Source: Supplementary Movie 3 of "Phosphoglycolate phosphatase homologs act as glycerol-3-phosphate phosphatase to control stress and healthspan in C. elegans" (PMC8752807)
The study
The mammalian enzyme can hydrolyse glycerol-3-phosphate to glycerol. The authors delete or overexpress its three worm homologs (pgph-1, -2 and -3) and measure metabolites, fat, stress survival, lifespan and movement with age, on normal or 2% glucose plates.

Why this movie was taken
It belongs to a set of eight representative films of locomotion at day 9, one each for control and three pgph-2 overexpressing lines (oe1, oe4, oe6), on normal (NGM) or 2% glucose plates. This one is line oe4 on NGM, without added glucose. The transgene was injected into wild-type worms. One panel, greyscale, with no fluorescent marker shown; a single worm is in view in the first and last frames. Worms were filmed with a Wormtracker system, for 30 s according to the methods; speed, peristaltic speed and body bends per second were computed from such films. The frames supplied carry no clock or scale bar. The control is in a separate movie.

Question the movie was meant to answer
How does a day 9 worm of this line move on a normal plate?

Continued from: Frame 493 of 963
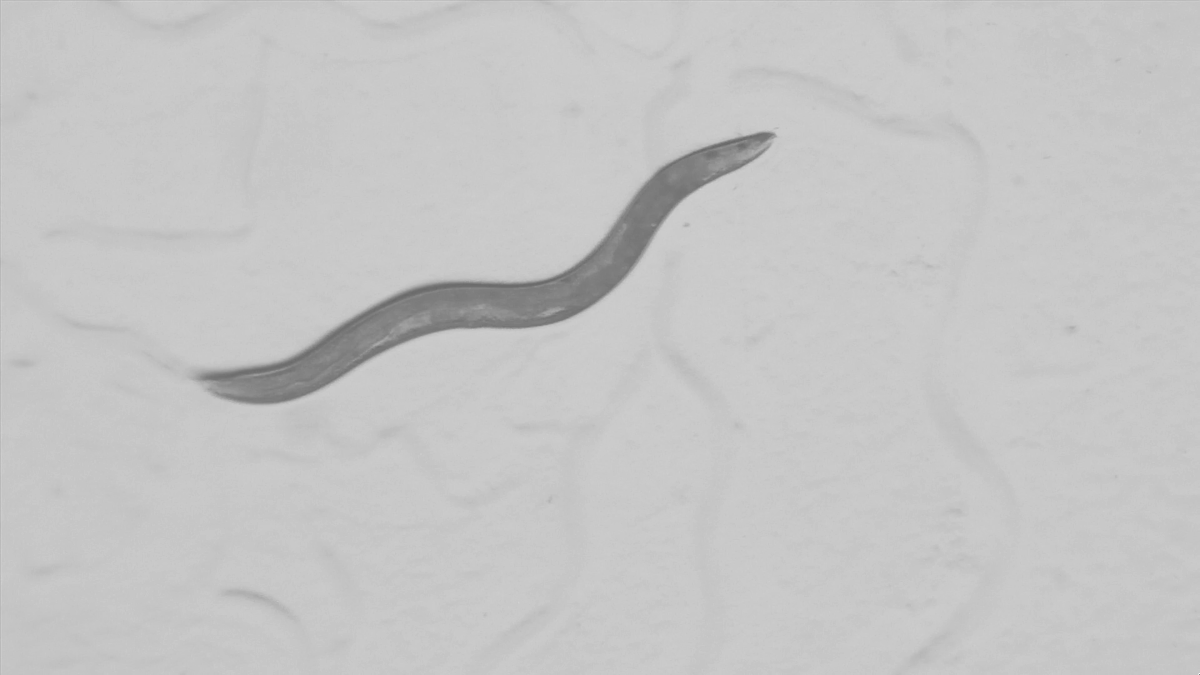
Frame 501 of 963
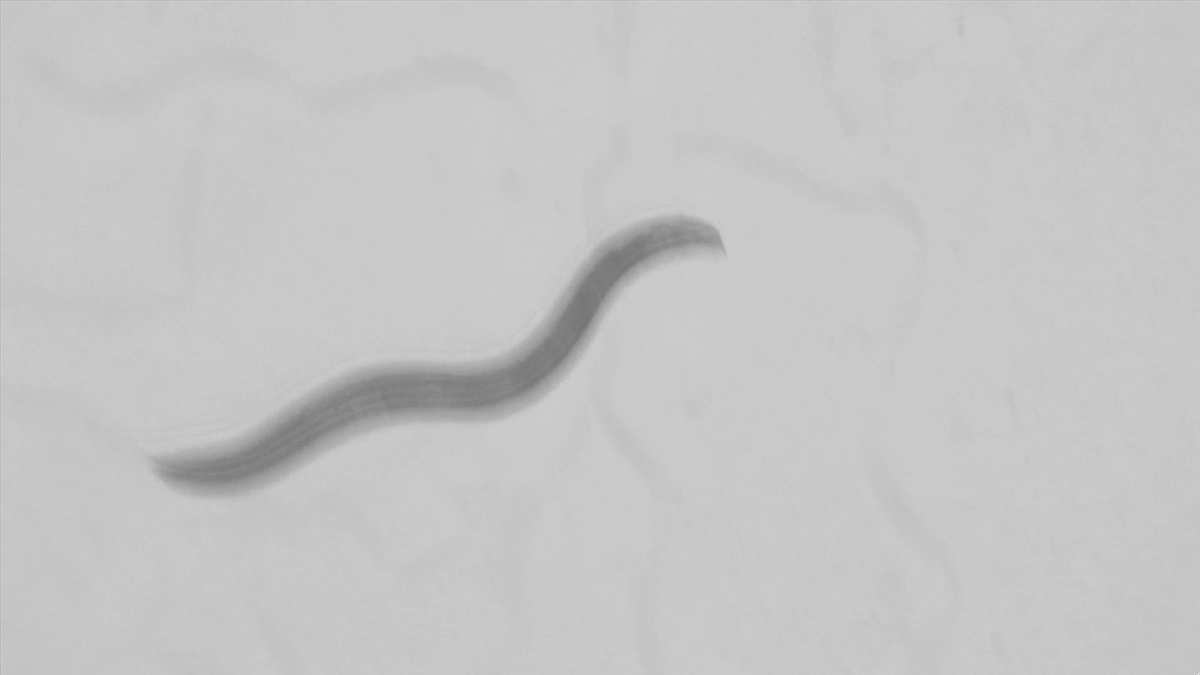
The worm is deepening the ventral turn at its head while its trunk holds almost the same wave. The nose, which extended nearly straight at frame 493, tips only slightly by frame 496. It then curls ventrally by frame 500 and stays there, a swing of about one body width in roughly 0.1 s if the film spans 30 s. Ventral muscle in the head has probably shortened further as the dorsal muscle lengthened.

This is far faster than the trunk wave travels, so it fits a foraging movement added to an existing ventral bend, though it could also be the onset of a tighter turn.

The worm has not backed up: the agar marks shift with it as the view moves. Against them, the trunk bends and tail move by only a fraction of a body width, too little to measure speed or slip in this blurred image. The loss of internal detail and the halo around the body reflect that blur, not a change in tissue.

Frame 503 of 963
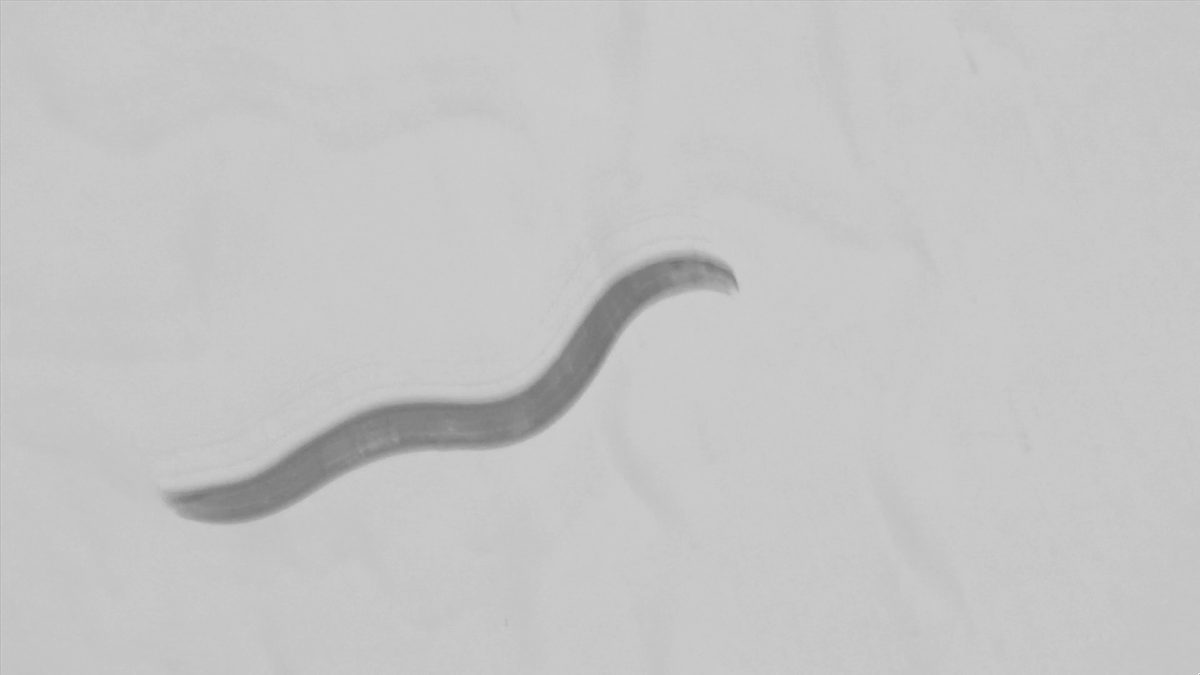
The worm does not measurably crawl in these two frames, about 0.06 s if the film spans 30 s. It holds the same alternating bends, and its nose stays curled ventrally. The whole animal seems to slide backward and sideways, but the agar marks shift by about the same amount, so this is still the moving view and not a reversal. An interval this short says little about muscle activity. Because the ventral curl has neither deepened nor relaxed, a brief foraging movement and the start of a tighter turn both remain possible.

The sharper image narrows the halo and restores internal detail, confirming that the body is intact. A pale area reappears in the head, where the pharynx lies. A slight notch just past mid-body, on the inside of the head's curl, is probably the vulva. That would fit the earlier reading that this turn is ventral.

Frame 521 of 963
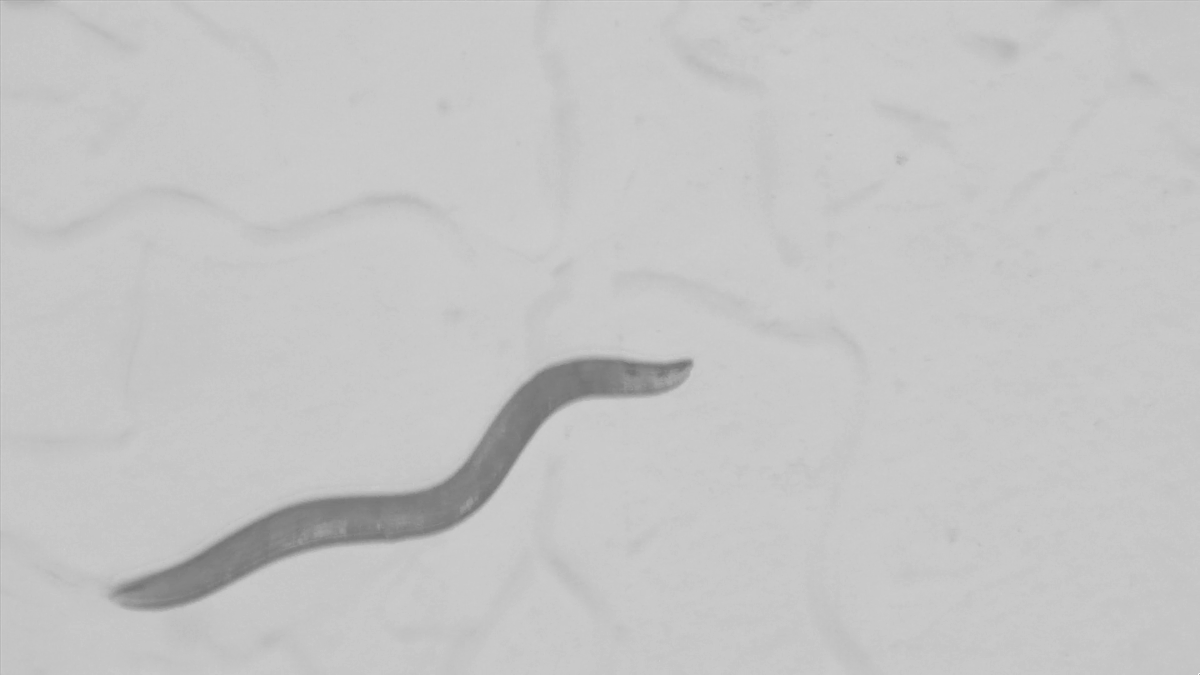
The worm releases its ventral nose curl and tips the nose dorsally while the trunk keeps crawling forward. The tip has largely uncurled by frame 509, points almost straight ahead through frame 515, and is lifted dorsally by frame 521, whereas the ventral bend behind it persists in the neck. Dorsal muscle at the tip has probably shortened as the ventral muscle relaxed. This favours a brief foraging movement over the tighter turn the last notes left open, although the dorsal lift could still begin the next body bend.

The apparent backward slide is again the moving view. Against the agar marks, the tail gains a little under half a body width and the nose somewhat more, partly because it straightened. The dorsal bend between neck and mid-body stays nearly fixed on the agar, so grip remains good. The notch, clearer in the sharper images, stays near mid-body on the ventral side, supporting its identification as the vulva.

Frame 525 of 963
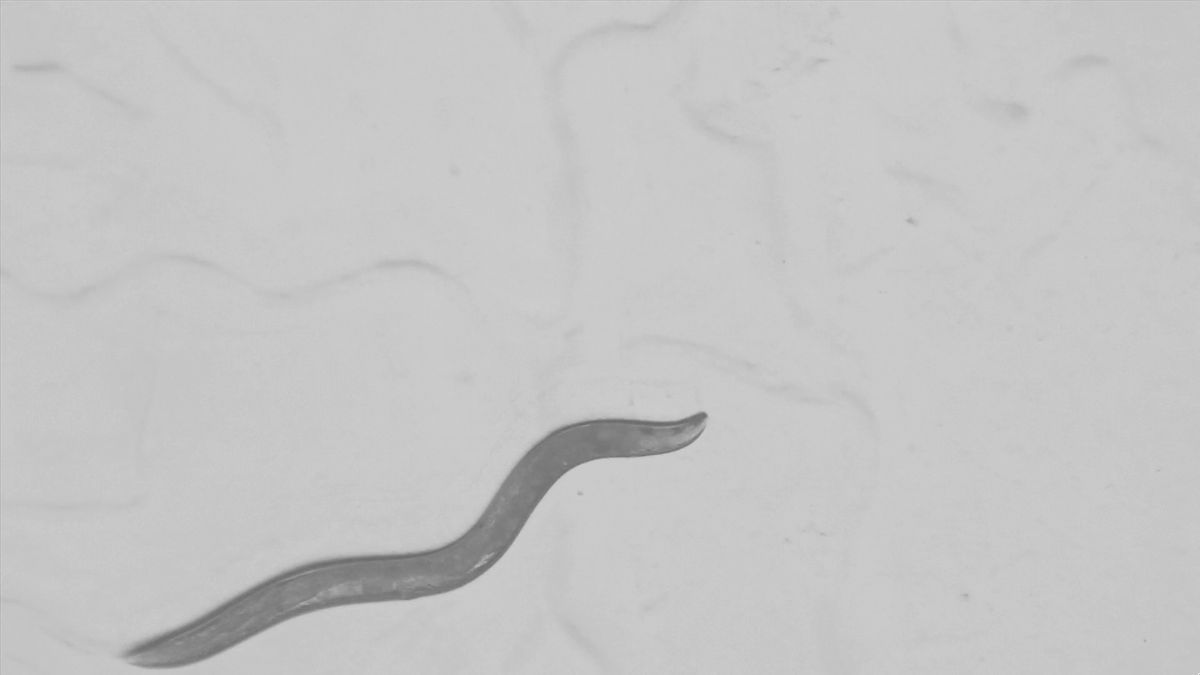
The worm lifts its nose slightly further dorsally while the rest of its wave hardly changes. Allowing for the moving view, the tip swings dorsally by about a quarter of a body width, while the ventral bend in the neck and the dorsal bend behind it hold their places. Dorsal muscle at the tip is probably still shortening, but the lift remains too small to tell a foraging movement from the start of the next dorsal bend.

Against the agar marks, the presumed vulva slips forward by at most a quarter of a body width and the tail tip by less. Over roughly 0.12 s (assuming 30 s overall) that is compatible with the earlier crawling pace, but too little for a new speed estimate. The briefly smeared outline is motion blur during the view shift. The sharper image afterwards shows an intact body with irregular pale patches ventrally on either side of the vulva. The uterus would be expected near there, but intestine could also account for them.

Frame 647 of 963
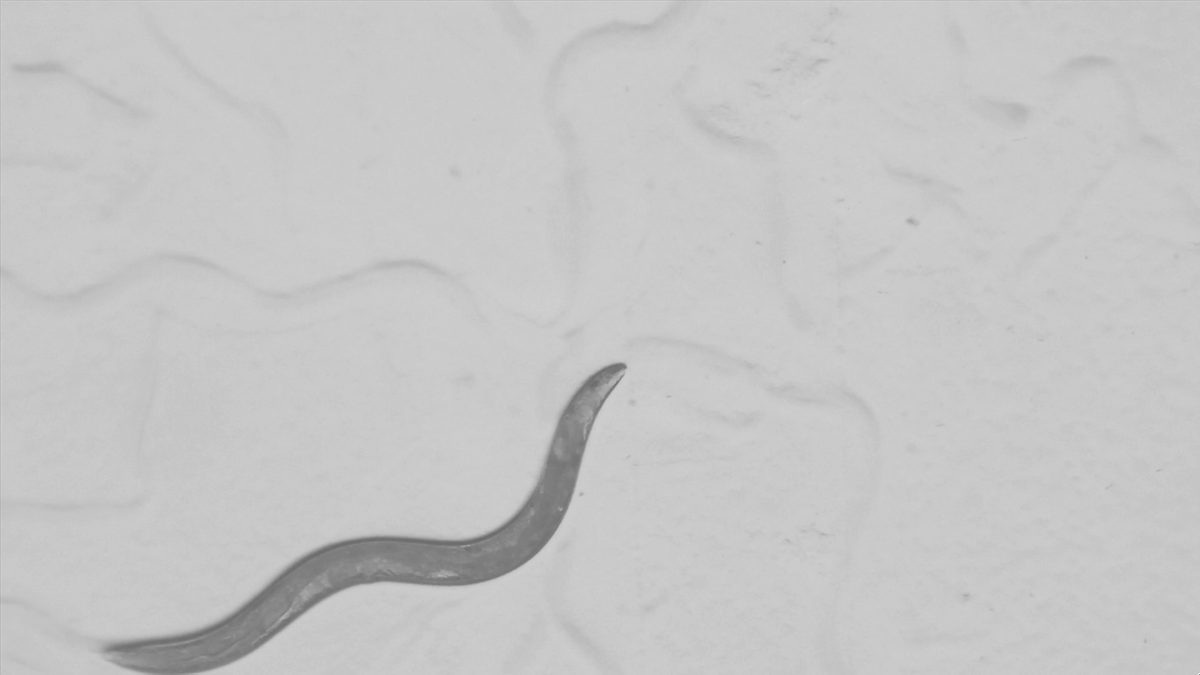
The worm interrupts forward crawling with a brief, genuine reversal, during which its bending wave runs the other way. Until about frame 581 it advances by nearly one body width, more slowly than before, while its nose alternates between dorsal and ventral swings without building a new trunk bend. The dorsal lift at frame 525 was therefore a foraging movement.

From about frame 582 to 610 the worm backs up by nearly two body widths, although the agar marks stay still. This is faster than its average forward crawl. The ventral neck bend passes out through the head, and the dorsal bend from mid-body travels headward behind it. Head-to-tail waves drive forward crawling and tail-to-head waves drive backing in wild-type worms, where AVA interneurons regulate the backward A-class motor neurons [PMC5780044]. That switch probably happened here; the trigger is not visible.

The relayed dorsal bend then lies behind the head, deepened by a dorsal head swing by frame 627, and the nose tips ventrally by frame 647. The trunk hardly moves after frame 610, so forward crawling has not clearly resumed. This day 9 worm can still change direction, which lowers its average forward speed without implying muscle weakness.

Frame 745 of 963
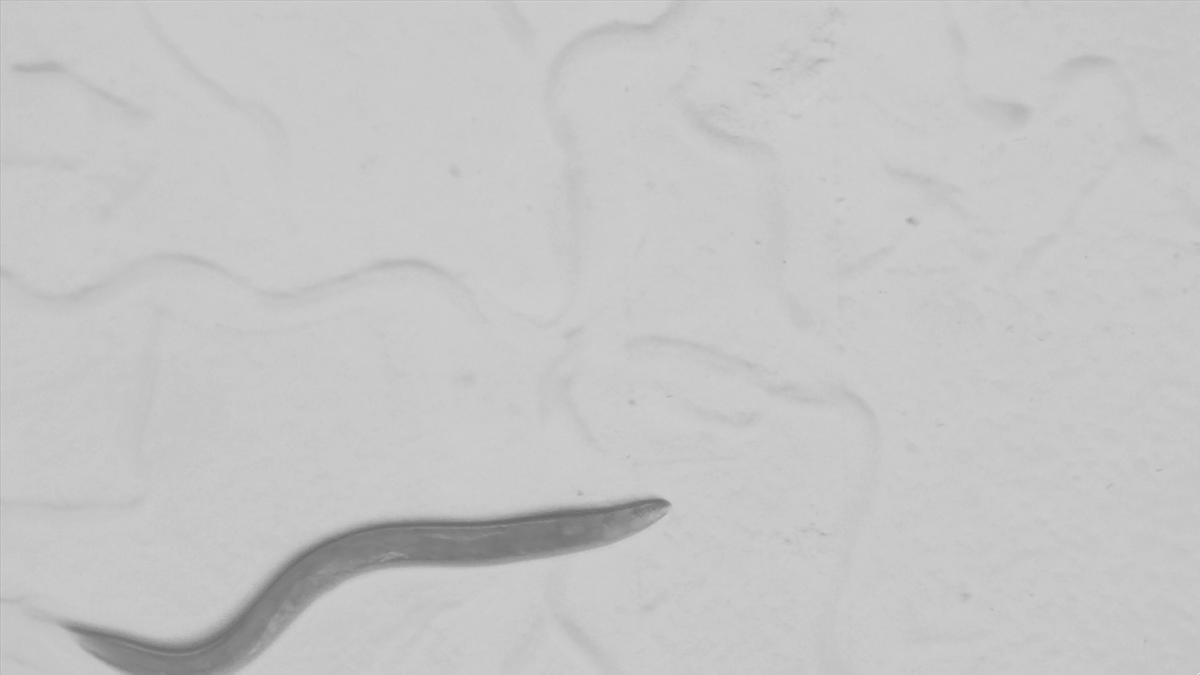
The worm backs up a second time, then abandons its dorsal heading and resumes crawling forward. Between frames 663 and about 699 the trunk slips back by well over a body width while the agar marks stay still, so the backward motor circuit was probably re-engaged after a pause. The bending wave again runs headward: the deep dorsal bend moves forward into the head, which curls tightly by frame 680 as it withdraws, and the bend then passes off the nose. The ventral bend behind it shifts headward too, while the tail re-enters its old groove and takes up a clearer dorsal bend.

The nose then hooks ventrally by frame 712 and straightens by frame 745, leaving the front half nearly straight. Meanwhile the tail advances by almost a body width. In wild-type worms a reversal often ends in a ventral turn, and this looks like a shallow one, not an omega turn.

The dorsal heading in the last note was therefore only tentative. Switching direction twice suggests the command circuits still work at day 9, though it costs forward distance.

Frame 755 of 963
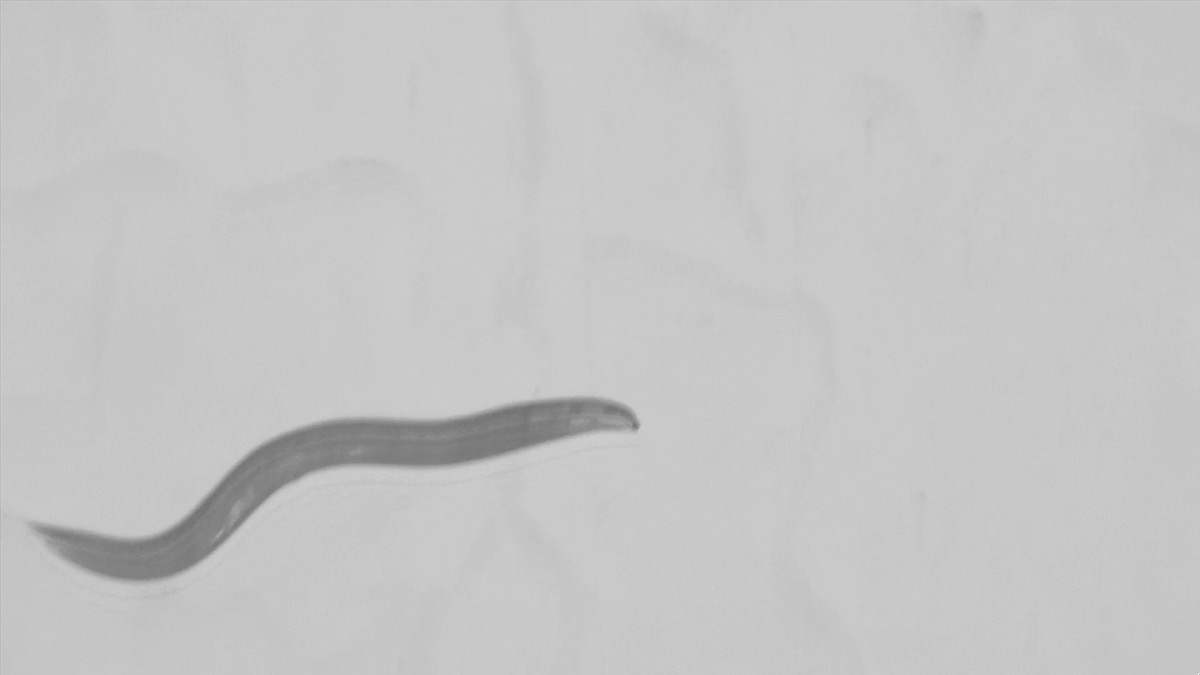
The worm continues the forward crawl it had resumed after its second reversal, and its nearly straight front half is regaining opposing bends. The nose points almost straight at frame 745, starts to droop ventrally by frame 747 and is clearly curled ventrally by frame 755, while a shallow dorsal bend becomes more distinct behind the head. Ventral muscle is probably shortening at the tip as dorsal muscle shortens farther back. The curl could be another foraging movement or the first part of a new ventral wave.

The body's apparent slide backward and sideways is the moving view. Against the agar marks, the tail gains about a quarter of a body width, while the nose moves forward by a similar amount and ventrally by about half a width. The ventral bend around the vulva and the dorsal bend near the tail keep their shape, so the trunk is following its existing wave. This supports resumed forward drive, but about 0.3 s (assuming 30 s overall) is too short for a reliable speed. The later loss of internal detail is blur.

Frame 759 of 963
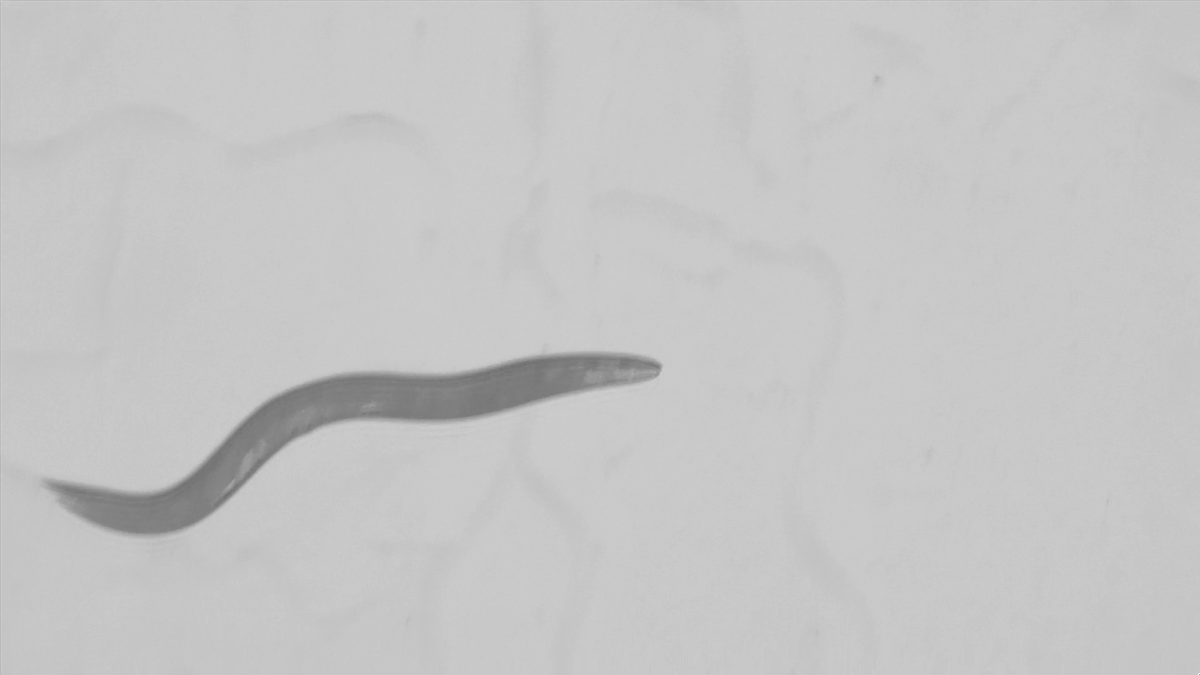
The worm is releasing the ventral curl at its nose while the trunk holds its forward-crawling wave. The tip is mostly uncurled by frame 756 and points almost straight ahead by frame 759, leaving only a shallow ventral bend behind it. Ventral muscle at the tip has probably relaxed, perhaps with some dorsal shortening. This quick release favours a foraging movement over the new ventral wave the last note left open, although the shallow bend could still grow and pass backward. Blur at frame 755 may make the uncurling look more abrupt than it was.

Against the agar marks, which shift with the moving view, the nose gains about a third of a body width, partly by straightening, and the tail tip at most a fifth. The dorsal bend behind the head and the ventral bend around the vulva hardly change. That is compatible with continued slow crawling, but four frames cannot give a speed.

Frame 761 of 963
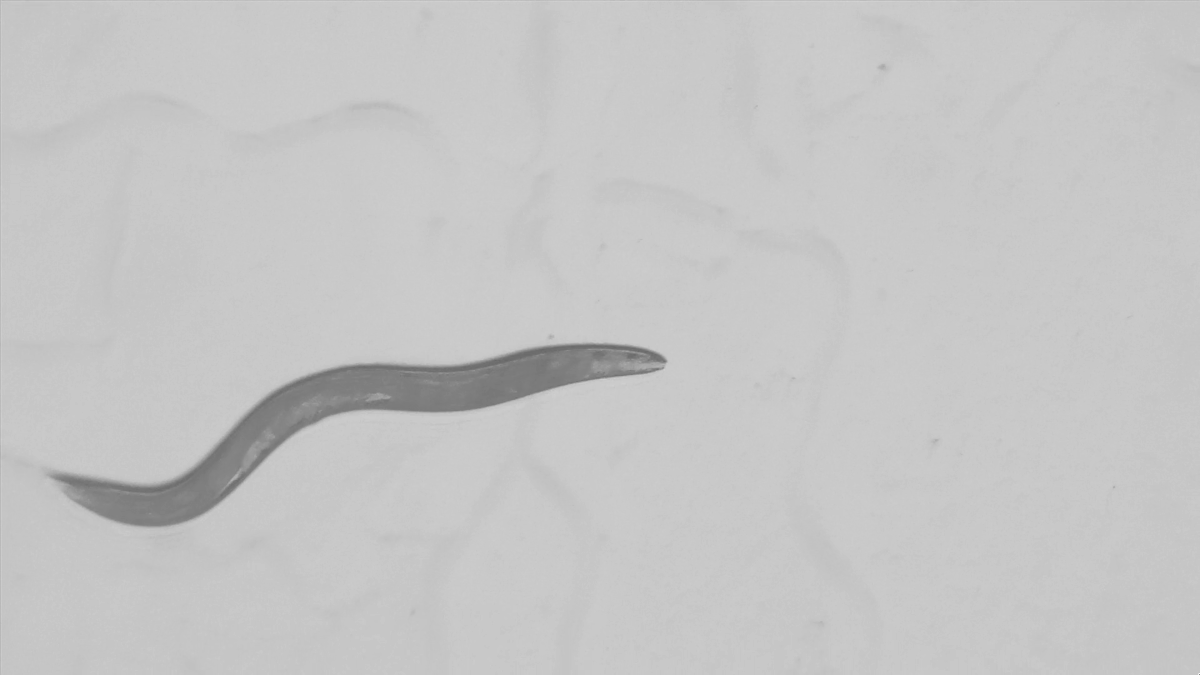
The worm does not measurably crawl or change its bends over these two frames, about 0.06 s if the film spans 30 s. Its nose and tail tip shift by nearly the same small amount as the agar marks, so the apparent sideways movement is again the moving view. The nose stays almost straight, with the shallow dorsal bend behind the head and the ventral bend around the vulva unchanged. The ventral curl has therefore not returned, but this is too brief to show whether a new wave will follow.

The sharper focus restores internal detail, including the pale pharyngeal region and irregular pale patches along the ventral side near mid-body. These patches resemble those seen around frame 525 and may belong to the uterus or intestine. Their reappearance with focus is not a change in tissue, and the body remains intact.

